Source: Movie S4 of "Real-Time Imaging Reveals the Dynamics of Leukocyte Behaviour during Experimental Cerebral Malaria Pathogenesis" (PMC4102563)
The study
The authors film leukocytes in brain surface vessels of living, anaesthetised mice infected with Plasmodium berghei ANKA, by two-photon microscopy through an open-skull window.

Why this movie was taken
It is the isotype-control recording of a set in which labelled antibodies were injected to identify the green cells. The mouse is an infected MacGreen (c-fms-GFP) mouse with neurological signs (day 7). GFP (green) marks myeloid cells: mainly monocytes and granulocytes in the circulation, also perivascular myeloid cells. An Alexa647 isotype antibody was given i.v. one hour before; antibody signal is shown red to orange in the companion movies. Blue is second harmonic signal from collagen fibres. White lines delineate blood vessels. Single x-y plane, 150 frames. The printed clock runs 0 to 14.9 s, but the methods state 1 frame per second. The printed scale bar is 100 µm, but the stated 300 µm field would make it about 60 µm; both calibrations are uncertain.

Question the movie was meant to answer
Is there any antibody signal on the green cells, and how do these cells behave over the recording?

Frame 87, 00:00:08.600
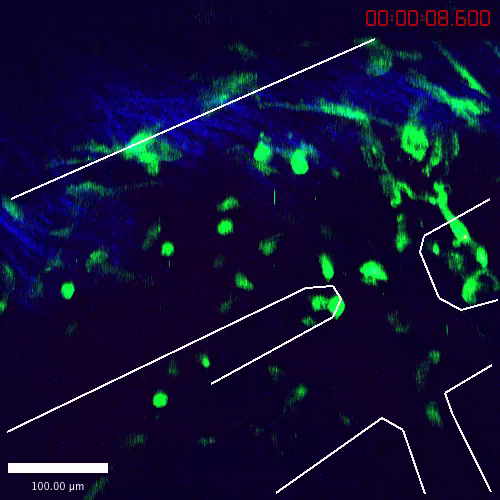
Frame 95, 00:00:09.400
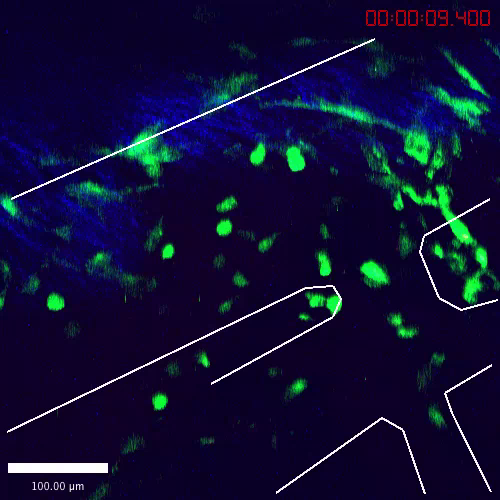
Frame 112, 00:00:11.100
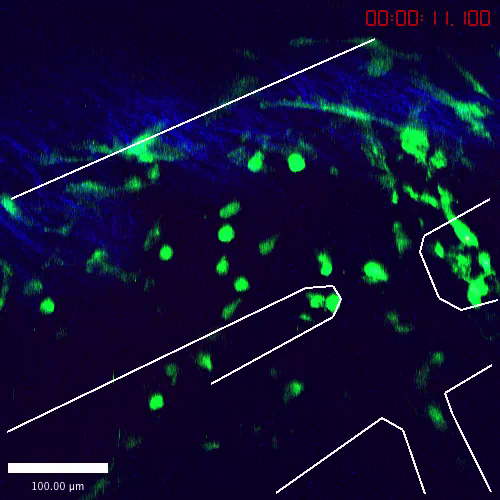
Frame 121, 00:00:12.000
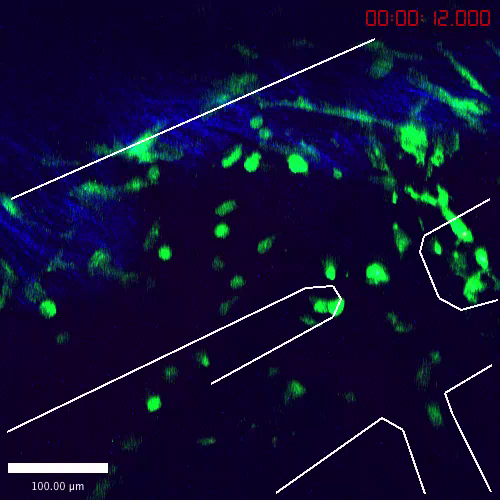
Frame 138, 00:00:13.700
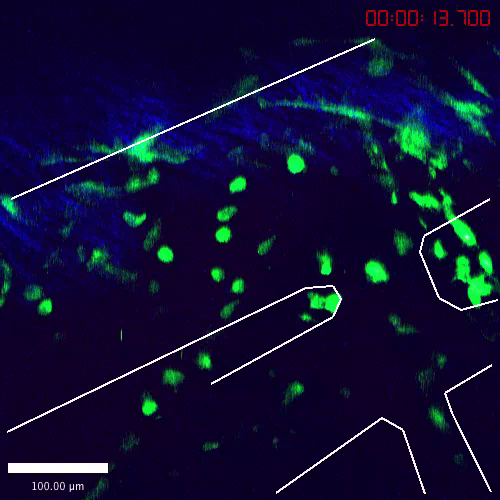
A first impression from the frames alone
A slow cell carries a rear-pointing tip, becomes round, then slips. Seen: around frames 90-115 the cell is teardrop shaped, its point directed away from its direction of creep. By about frames 124-132 it is round, and around frames 133-138 it slides. The dim cell ahead of it (frames 1-20) and the oval trunk cell (about frames 87-132) show similarly directed tails. Established: crawling leukocytes can trail a uropod, and rolling cells can be held by rear membrane tethers. Inference: losing a rear anchor may precede the slip. This would join the creeping and slipping behaviours in one sequence.

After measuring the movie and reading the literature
Two creeping cells lose a tail, then slip
In one brain vessel of a mouse with cerebral malaria, both slow immune cells seen to slip downstream (2 of 2) had lost a rear tip beforehand, but one of them had earlier lost its tip without slipping and two other cells stayed round without slipping, so tail loss is not shown to cause the slip.

The test the claim needs, whether slips follow tail loss more often than they occur without it, cannot be settled here: there are two slips. Both (2 of 2) follow tip loss. Of three clean tip losses, two are followed by a slip; counting a neighbour's bump, two of four. Two other cells stay round for 150 and 84 frames without slipping.

Seen. The named cell carries an upstream tip at frames 88-126, 15-20 degrees from straight rearward (flow arrow), and slips about 19.5 px downstream within 134-137, then re-arrests. A second cell carries a similar tip to frame 70, is round by 72-75, and slips 21.8 px around 89-97.

The stated timing is partly a focus effect. The named cell looks round at 119-120 and 127-132, mostly deeper views, yet is tailed at 121-126. In comparable focus its tip shortens from about 7 px to 4-5 px by 126 and 2.8 px by 133-134, where it is oval. That last step rests on two frames, one borderline. My focus index was measured at the first cell and follows the second poorly.

The anchor idea gets mixed evidence. At frames 88-98 the tip moves about 2 px while the body moves about 6, as if held; at 98-126 the tip moves about 11 px and the body 9, so it retracts before the slip. The second cell slips about 17 frames after rounding. Against a simple rear anchor, the first cell lost an earlier tail between about 49 and 65, stayed round to 81 without slipping, and regrew one. It was also round at 1-13, and its extension pointed forward at 13-28.

The best reading is crawling with a trailing end that stretches and retracts, and occasional slips under flow. Uropod, tether and adhesion are untested: there is no label for them, thin tethers would be invisible, and a lobe in frame 136 leaves a collision possible.

No repeat was found in the four other movies opened, but they are short loops and S3 was not tracked. The paper defines rolling cells as round and plots irregular speeds in Fig. S5D; the passages I found do not describe tails. The nearest opened work shows rear tether breaks causing microjumps in rolling neutrophils, and delayed uropod release during extravasation. What remains is an ordering in two cells of one vessel. Faster volumetric imaging with a membrane label would decide.

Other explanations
1. Chance order of shape change and slip (about 15%): only two slips; one clean tip loss without a slip in two cells; two persistently round cells without slips. Not excluded.
2. Focus effect makes the tip vanish in the whole sequence (about 10%; a major contributor to several cited round frames): for, A is round at 119-120 and 127-132 in deep view and tailed again at 121-126; A's final loss rests on frames 133-134. Against, 134 is clearly shallow (52.5) without the knob, and C is round in place at 80-82.
3. A rear anchor or membrane tether breaks and releases the cell (about 10%): for, A's tip is nearly fixed for about 10 frames, tail and slip directions fit, and tether breaks are known to cause jumps. Against, the tip then advances faster than the body and shortens over about 30 frames, with the slip later; C waits about 17 frames after rounding. An unseen thin tether breaking at the slip is not excluded.
4. Passive stretching by flow or a bump from a passing cell (about 5%): for, tip along flow, and a front lobe in frame 136. Against, steady flow does not explain A's round period at 65-81. The lobe may be motion during scanning or a touching cell.

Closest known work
Nearest opened: PMC4928115, neutrophils rolling on P-selectin in a flow chamber; breaking a rear tether gives an immediate forward microjump. Same: rear attachment lost, then downstream jump. Differs: thin tethers, sub-second timing, in vitro; here a broad tip and delays of several frames. Left as new: only this order in two GFP+ cells of one brain venule in cerebral malaria, with no demonstrated cause.
PMC10431918 (opened): delayed uropod detachment with elongation in extravasating neutrophils in vivo. Same: rear retained, cell stretched, then released. Differs: at the vessel wall during exit, neutrophils, no intraluminal slip.
PMC3656870 (opened): tethers of a monocyte line on VCAM-1 by force microscopy, no vessel.
PMC6279920 (opened): review; selectin bonds break at the trailing edge in rolling, a contractile uropod forms in motility.
PMC8485030 (listing only): crawling of patrolling monocytes. PMC5131904 (listing only): two-photon imaging of myelomonocytic cells in the same disease. Neither opened.
PMC4102563: the source.

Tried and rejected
First drift registration was partly pinned by the printed vessel line; repeated with overlays masked. My first draft said the tip simply travels with the body; the frame-by-frame positions show a near-fixed phase first, so that claim is withdrawn. Automatic slip search in other movies: candidates viewed and rejected; S5 and S10 events are listed twice because the files loop. Automatic tail/round counting: many tracks merge with passers-by or perivascular cells, so no rate or significance is claimed. A single late tail reading on C at frame 135 (extension 9.3 px, deep view) was not inspected. Not run, and no calls left: a focus index local to C, inspection of the two uncertain automatic tracks, and slip frequency with against without prior tail loss, which two slips cannot settle.

